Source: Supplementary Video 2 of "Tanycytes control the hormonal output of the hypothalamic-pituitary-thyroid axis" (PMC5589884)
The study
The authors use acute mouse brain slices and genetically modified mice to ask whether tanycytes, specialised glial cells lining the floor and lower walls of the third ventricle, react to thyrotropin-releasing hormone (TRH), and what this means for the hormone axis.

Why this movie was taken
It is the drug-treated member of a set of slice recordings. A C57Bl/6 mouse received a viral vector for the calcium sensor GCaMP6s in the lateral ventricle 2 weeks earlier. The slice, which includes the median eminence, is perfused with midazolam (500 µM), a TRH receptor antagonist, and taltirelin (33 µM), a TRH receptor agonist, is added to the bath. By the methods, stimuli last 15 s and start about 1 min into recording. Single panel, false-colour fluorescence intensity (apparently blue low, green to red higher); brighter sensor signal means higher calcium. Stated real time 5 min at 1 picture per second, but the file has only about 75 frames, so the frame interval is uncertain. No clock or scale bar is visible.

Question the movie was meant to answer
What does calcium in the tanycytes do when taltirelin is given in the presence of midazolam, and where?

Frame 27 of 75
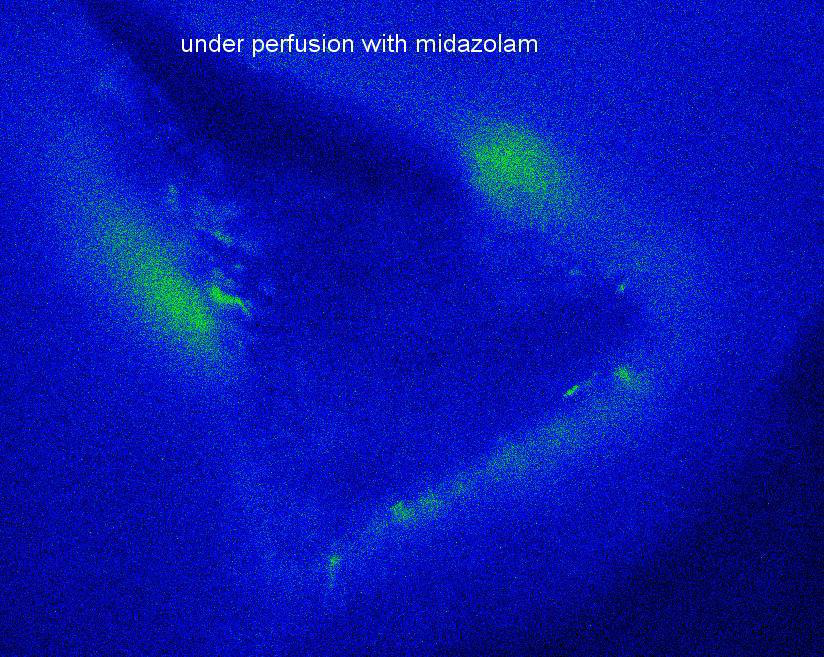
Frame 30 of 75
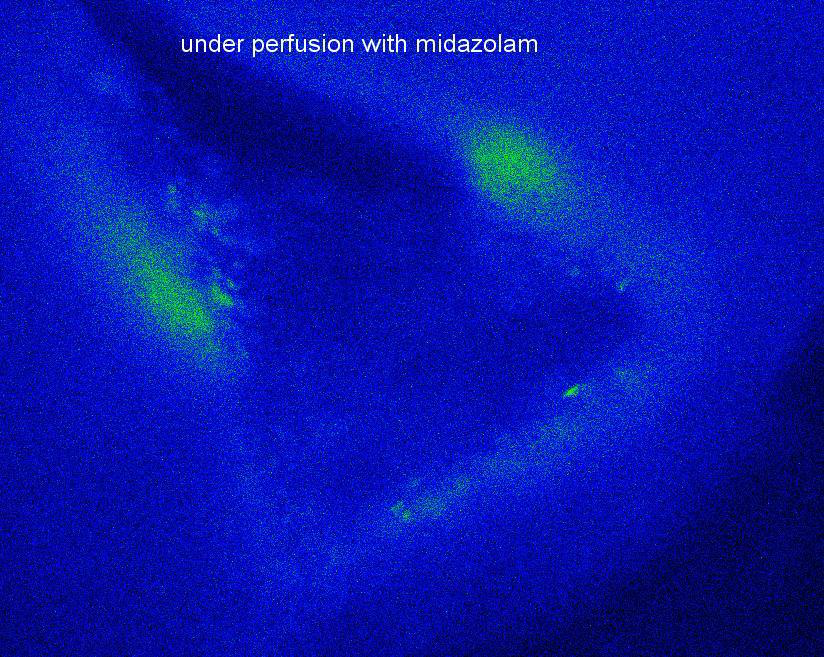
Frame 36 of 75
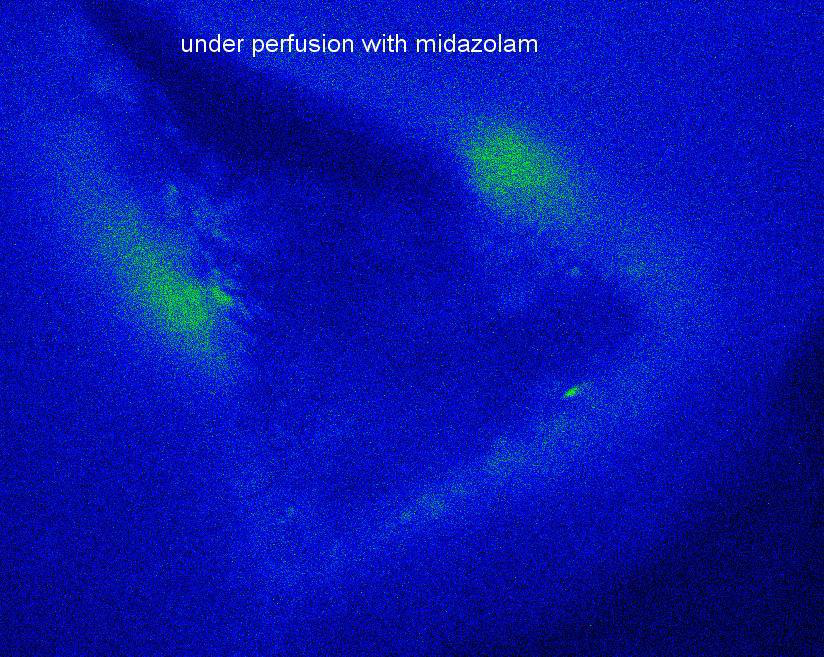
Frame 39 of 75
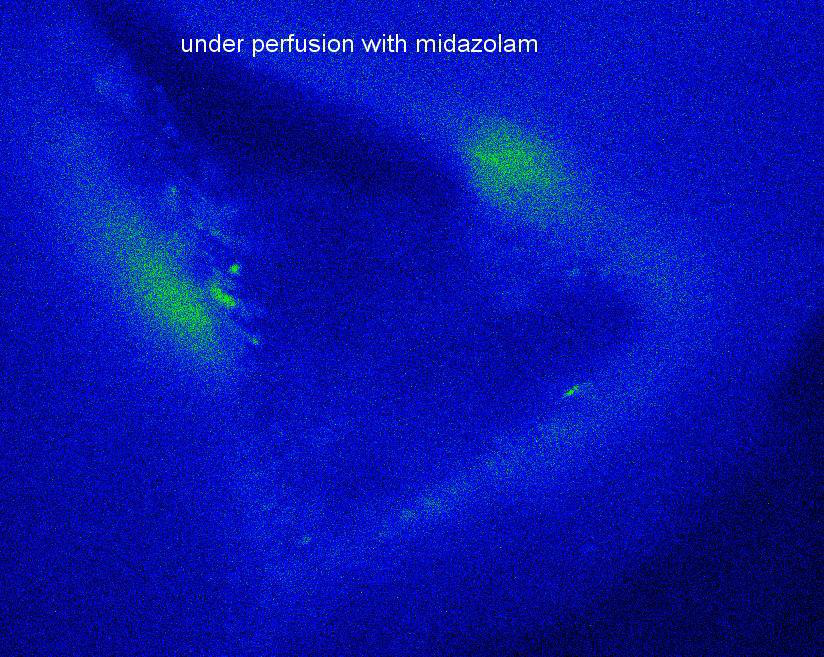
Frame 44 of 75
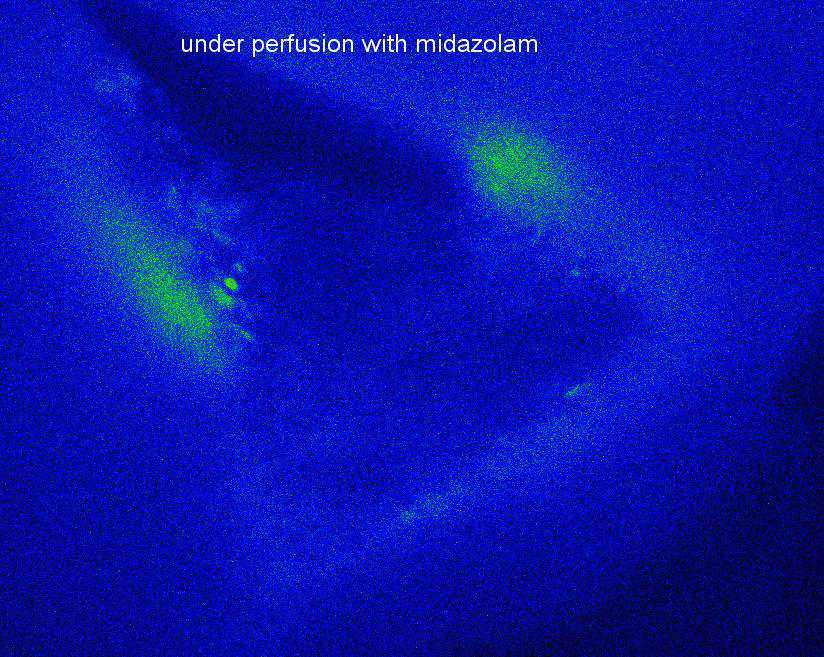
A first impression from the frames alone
One lumen-side cell stays high long after the floor recovers, then falls in stages. The elongated signal appears abruptly at frame 27 and stays strong to about frame 39. It dims by frame 43, partly rebounds at frames 44-47 and is near rest by frame 49. The surrounding floor has recovered by about frame 39. By the notes, a spot of the same place and shape lights after taltirelin in both paired recordings and also outlasts the floor, which makes stray material unlikely. Midazolam shrinks the floor's response strongly, yet this cell still gives a bright, long one. Inference: sustained calcium entry, slow clearance or a less midazolam-sensitive pathway. It may be a supraependymal neuron or immune cell rather than a tanycyte.

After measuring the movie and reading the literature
One floor cell stays active after its neighbours
In one mouse brain slice, a single cell at the fluid-facing edge of the third-ventricle floor kept a raised calcium signal longer than the floor's average after each of three doses of a thyroid-axis peptide mimic, including the dose given with an antagonist, but why it did so was not tested.

The event is real. At frame 27 a small elongated body at the fluid-facing edge of the floor jumps to near its plateau within two frames, stays high for about ten and is nearly back by frame 49. The whole-floor signal begins at frame 24 and is half recovered after frame 34; the cell is half recovered after frame 39-41. At roughly 4 s per frame it lags the floor average by 20-28 s. Its immediate surroundings are late too, to frame 38, so the local lag is only 1-3 frames at half-maximum. Dips at frames 43 and 46 are genuine fluctuations of the cell, but neither clean steps nor repeated in the paired movies.

The same body lights before midazolam and after washout, making 3 of 3 applications, and each time outlasts the floor average. It was silent in 99 of 99 sampled quiet frames. Between recordings the floor shifted about 5 px while the wall stayed, and the cell went with the floor. Debris or a chance burst is therefore very unlikely. Under midazolam, 1 of 10 sharp floor spots, this cell, lasted 14 contiguous frames at half-maximum; the other nine lasted 1-3 by this measure, though one is visible by eye for about 5. Brightness is not what sets it apart.

The proposed cause is untested. No blocker, calcium-free recording or stain of this cell exists, so sustained entry, slow clearance, receptor number and cell identity stay open. Special resistance to midazolam is also unresolved: the cell's response becomes much shorter (22-23 to 13 frames), but its contrast over the local background is not reduced, and the colour scale is not linear. The paper's data show incomplete block, so residual receptor activation is enough. Part of the cell's distinctiveness comes from comparing one sharp cell with an out-of-focus average, and a local delivery difference remains possible because the ring is late.

The paper averages the whole layer and reports the maximum, so it does not describe this cell, but it shows varied single-cell traces and lingering spots in another slice. The nearest work describes a tanycyte subpopulation that responds to TRH, with individually independent spontaneous activity. What is left is one cell, in one slice, late to recover three times running: a documented instance of cell-to-cell variation. Scoring sharp single cells over repeated pulses in several slices, then staining them, would show whether it generalises.

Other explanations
1. Local delivery or washout difference, a place where drug arrives and leaves later (about 12%). For: the ring around the cell also starts late (29) and ends late (38) in the main movie, and the last-response maps are late around it. Against: nearby sharp spots at x 541 and 555 last one contiguous frame, and glow from the cell may contribute to the ring.
2. Supraependymal neuron or immune cell (about 12%). For: lumen side, elongated. Against: moves with the floor, responds to taltirelin 3 of 3. Cannot be decided without staining.
3. Chance spontaneous event (about 3%). Against: 99 of 99 sampled quiet frames silent; spontaneous wall spots last 5 frames or less.
4. Debris, drift, focus or repeated frames (about 3%). Against: fixed centroid, flat wall, no duplicated frames (frame differences 15.1-15.9).
A separate question is less midazolam sensitivity, which stays open. Against: duration falls from 22-23 to 13 frames raw (24 to 14 background-subtracted), and raw peak from 590 and 555 to 400 on a display about 1.25 times brighter. For: cell-minus-ring contrast is not lower (188, against 174 and 171), while the floor's rise falls from about 185 and 166 to 12. The colour scale is not linear and the raw unblocked peaks contain out-of-focus floor light, so amplitude cannot settle it. Other sharp spots also stay bright under midazolam.

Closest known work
Nearest: PMC10033832 (opened, passages). TRPM5-positive tanycytes of the median eminence are a subpopulation that expresses Trhr, responds to TRH, and is spontaneously active out of step with neighbours. Same: functional differences between individual tanycytes and TRH responses. Differs: no midazolam and no single cell compared with its surroundings over repeated pulses in the passages read.
PMC5589884 (source, opened): same experiment and agonist, layer average and a few single-cell traces; not this persistence.
PMC3521152 (opened, passages): in pituitary cells TRH gives release then sustained influx through L-type channels. A possible mechanism, different cell.
PMC6603095 (opened, passages): beta2-tanycytes express low Trhr; no single-cell kinetics in those passages.
PMC8347199 and PMC4623158 (opened): no useful match on lumen-side cells of the floor.
PMC3466466 (abstract only): taltirelin is a TRH-receptor superagonist.
Left as new: only that one re-identified cell was late to recover in 3 of 3 pulses, with and without midazolam.

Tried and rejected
Strict staged fall: real fluctuations, not steps, and absent in 2 of 2 other movies. Exceptional brightness under midazolam: other sharp spots reach up to 86% of its contrast. Half-width as a marker of the cell: fails in the unblocked movies (80th and 91st percentile). Clear midazolam insensitivity: duration falls, amplitude measures disagree. Absolute F/F0: not possible from false colour with different display gain. First object search started below the cell and found a diffuse floor patch; corrected in a check. The centroid search also missed the cell in frame 22 of the first movie (landed at y 418), so that position was not used.

